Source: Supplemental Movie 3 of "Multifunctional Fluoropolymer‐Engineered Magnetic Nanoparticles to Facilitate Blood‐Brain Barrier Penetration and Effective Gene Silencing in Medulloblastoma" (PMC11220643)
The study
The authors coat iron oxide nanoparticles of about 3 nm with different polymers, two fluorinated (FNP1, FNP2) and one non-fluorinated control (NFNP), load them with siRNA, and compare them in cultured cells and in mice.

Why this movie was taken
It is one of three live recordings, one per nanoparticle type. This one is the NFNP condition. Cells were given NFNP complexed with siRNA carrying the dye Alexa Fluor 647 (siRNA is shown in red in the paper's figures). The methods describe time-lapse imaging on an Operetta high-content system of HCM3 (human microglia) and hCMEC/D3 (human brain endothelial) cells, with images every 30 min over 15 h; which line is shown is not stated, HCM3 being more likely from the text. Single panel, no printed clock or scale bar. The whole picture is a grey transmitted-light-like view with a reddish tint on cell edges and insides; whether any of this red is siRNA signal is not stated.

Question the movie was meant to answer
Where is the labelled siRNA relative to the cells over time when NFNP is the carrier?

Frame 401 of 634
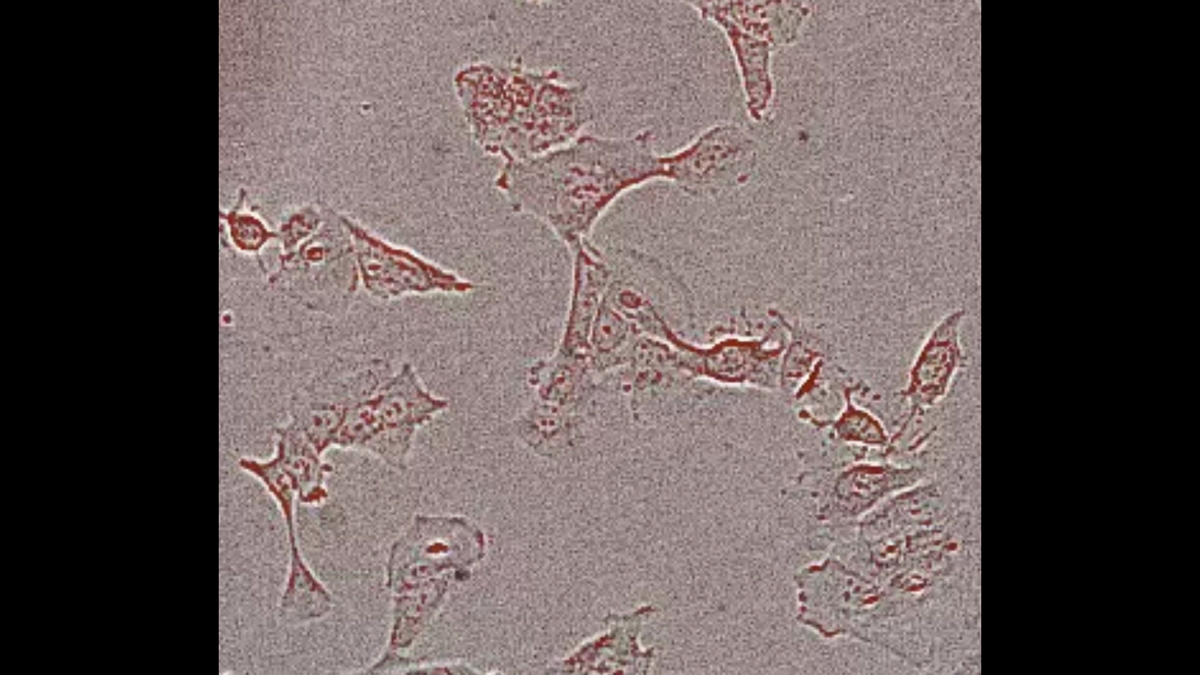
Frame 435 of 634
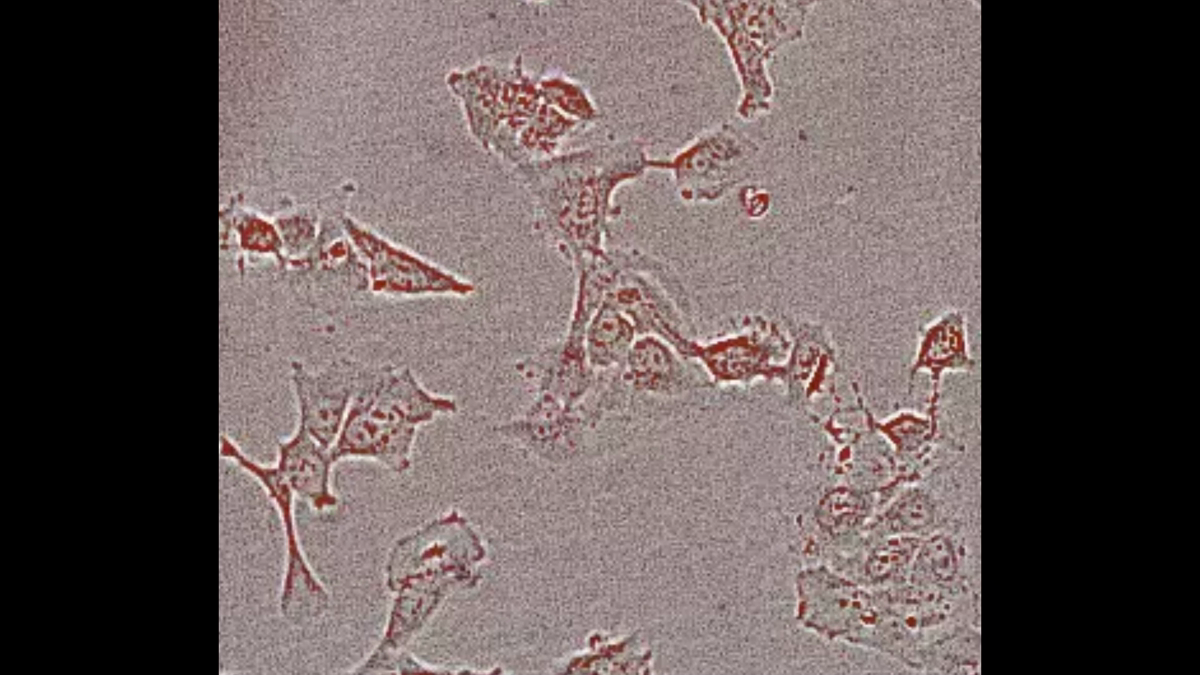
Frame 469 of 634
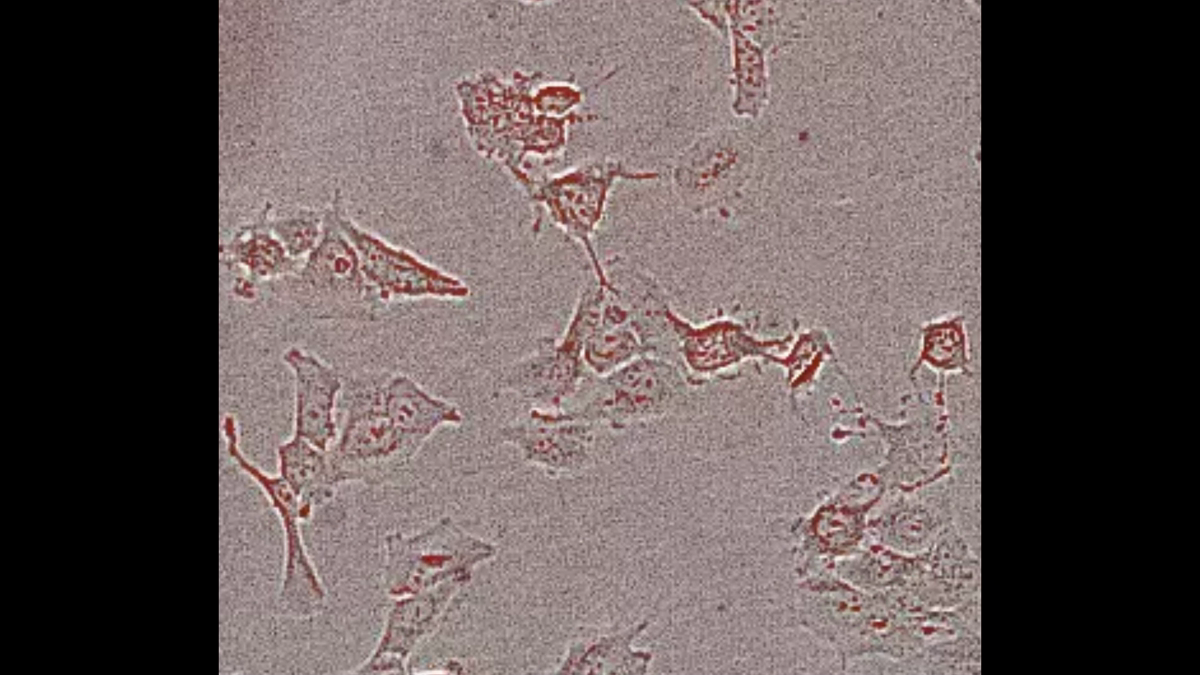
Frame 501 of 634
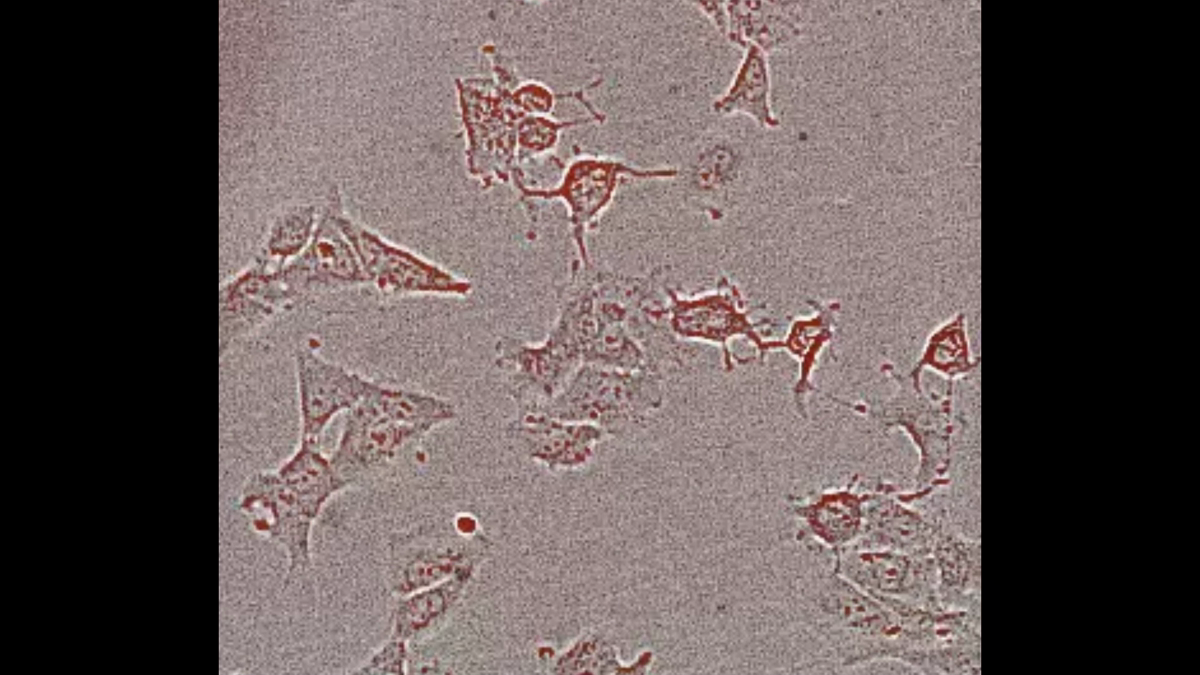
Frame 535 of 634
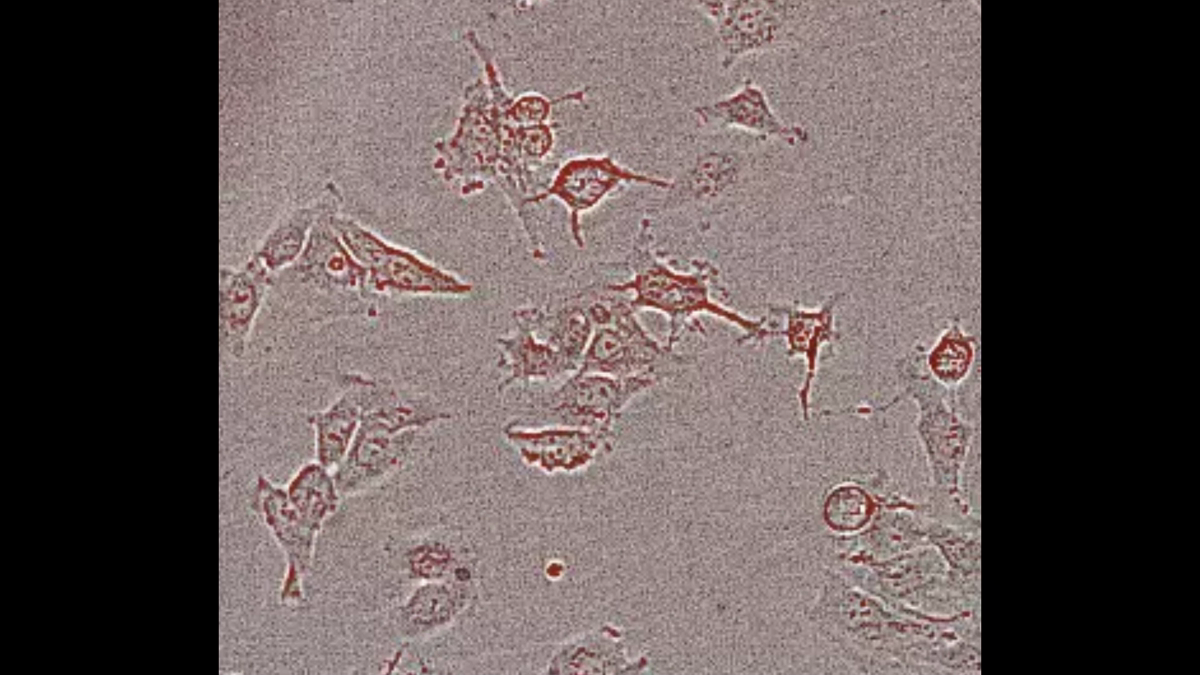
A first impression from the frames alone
Late shift from broad sheets to compact bodies with thin straight processes, in groups that do not touch. In the frames, cells gain and lose thin sheets about equally until about 301-369. From 401-469 several separate groups then compact: the upper cell bunches up, the right-hand cells become small bodies joined by threads, and the central sheet breaks into a tripod. Many still stand on narrow, often knob-tipped processes at 569. The lower-left group lags, spreading at 435-501 and breaking into smaller bodies by 569. Established: higher contractility, weaker adhesion or lamellipodium loss can leave such shapes. Inference: because the groups do not touch, a shared cue in the medium, delayed carrier stress or repeated-imaging stress fits better than one cell pulling on another. No untreated control is shown, so none of these can be credited.

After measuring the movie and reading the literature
Cells retract late in one carrier-movie field
In one filmed field, flat cells gradually pull in and leave thin threads, most clearly in about half of the area; stress from the non-fluorinated carrier is a plausible but untested cause, and the same field also appears inside the movie labelled as another carrier.

What cannot be tested comes first. No untreated, polymer-only or unilluminated well exists here, and neither the cell line, the dose nor, strictly, the carrier of this field can be verified. The cause is inferred; only the shape change is seen.

The change is real but gradual, staggered and uneven. The movie holds 18 distinct pictures. Around 301-369 the central cells form a broad sheet; later it tears into small dark bodies, the upper cell bunches up, and straight, sometimes knobbed threads remain. Crop cover falls modestly and separate pieces roughly double. Four of five boxes end smaller and one larger, at different times; only one shrinks steadily, and a break is hardly better than a line. So the proposed synchronous cue is not supported.

A second file helped. From frame 463, Movie 2, labelled FNP2, shows a wide field of which the main movie is a magnified crop: all 18 pictures pair in order at 0.87-0.89, against at most 0.48 for wrong pairs; other fields score 0.23 or less. One recording thus appears under two carrier names. A leftover NFNP clip is my preferred reading, not a proven one.

In that wide field cover falls 21% in pair means, but alternating picture quality makes this 11% or 30% depending on which pictures are used. Thirteen of 15 tiles trend down, eight clearly; on odd pictures alone eight drop, five stay and two rise (by hand). The central tile, holding much of the crop, is flat. Declining tiles lie far apart, so one cell tugging neighbours is an unlikely sole cause.

Two of two independent fields gain cover. The FNP1 result reversed under a first, faulty segmentation and rests mainly on the visible network growth; the FNP2 field has only 14 pictures. FNP1 cells begin with tripod and knobbed forms, so the shape is not specific.

The paper uses the movies only for siRNA uptake. Separately it reports that NFNP lowers HCM3 viability and raises ROS; it found no toxicity in the endothelial line. Figure S14 could not be viewed.

The nearest paper opened, PMC7764502, shows iron oxide particles rounding cells, shrinking focal adhesions and lowering real-time impedance. Retraction fibres after adhesion loss are known. Carrier stress is my best explanation at 45%, general well stress 30%. What remains new is one field of imaged retraction: a likely visible counterpart of reported toxicity, of modest interest. The shared field deserves a check by the authors.

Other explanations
1. Well or imaging stress not specific to the carrier (medium change, evaporation, temperature, light): about 30%. For: wide, gradual, no control, one well. Against: 2 of 2 other fields gain cover under the stated common protocol, though timing (4 or 24 h) and density may differ.
2. Ordinary motility, spreading-rounding cycles and mitotic rounding: about 15%. For: box directions differ (4 down, 1 up), central tile flat; tripod and knobbed cells already present at the start of FNP1, so the shape is not specific; late smooth round cells may be mitotic. Against: 8 of 15 tiles drop clearly even on odd images only, 2 of 15 rise.
3. Focus, compression or segmentation artefact: about 5%. The odd-even alternation changes the size of the drop (11% or 30%), but both sets fall and the shape change is plain by eye.
4. File mix-up, the field is really FNP2: about 10%, overlapping with the causes above. A leftover NFNP clip appended to Movie 2 seems likelier, but this is not provable.
5. Timed shared cue near 401: about 3%. Staggered boxes and no clear break speak against it; a formal synchrony permutation test was not run.
One cell pulling on its neighbours: not favoured as the sole cause, because declining tiles lie far apart. Microglial activation cannot be told from toxicity here.

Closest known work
PMC7764502 (opened), nearest: thiol/silica-coated iron oxide particles make A549 cells small and round at 24 h, collapse microtubules, shrink focal adhesions and lower real-time impedance, while Trypan blue shows no toxicity. Same: loss of spreading from an iron oxide carrier, followed in time by impedance. Differs: coating, cell line, no imaged retraction sequence.
PMC11220643 (source, opened): same carrier, toxicity and ROS as end points, not shape over time.
PMC8614058 (opened): silica-coated magnetic particles raise ROS and swell and round BV2 and primary rat microglia within 12 h; different coating.
PMC3382777 (opened): bare iron oxide elongates endothelial cells and disrupts actin, coated does not; a different shape outcome.
PMC10165398 (opened): interphase rounding after adhesion loss, via ROCK, leaving retraction fibres; Accutase, minutes.
PMC2632982 (abstract only): iron particles, ROS and microtubule remodelling in endothelium.
Left as new: only an imaged, gradual retraction in one field labelled NFNP.

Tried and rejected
Sharp onset at 401: break fit barely better than a line. Synchrony: 5 boxes differ; no permutation test. Solidity: inconsistent (upper falls to 0.73, right rises to 0.81), not used. Round-cell ring detector: 0-2 early, 4-5 late at one radius, but 3, 1, 0 at the end for the other and misses most visible round cells, so not evidence. First segmentation (median threshold) gave a FALL for FNP1 (0.226 to 0.182; 0.188 to 0.087 stricter) because rising coverage raised its threshold and late outlines missed visible cells; with a 10th-percentile threshold FNP1 rises 0.296 to 0.502, or 0.250 to 0.392 stricter. The FNP1 direction thus depends on segmentation choice and is supported mainly by eye; FNP2 rises with both. Red as siRNA: follows dark structure (correlation -0.57 to -0.59), bright-red pixels about 0.1% early and late in the main movie, against 0.02% to 2.2% in FNP1. Speck tracking for drift failed. Same-field control: other fields score 0.23 or less, main 0.86-0.87.

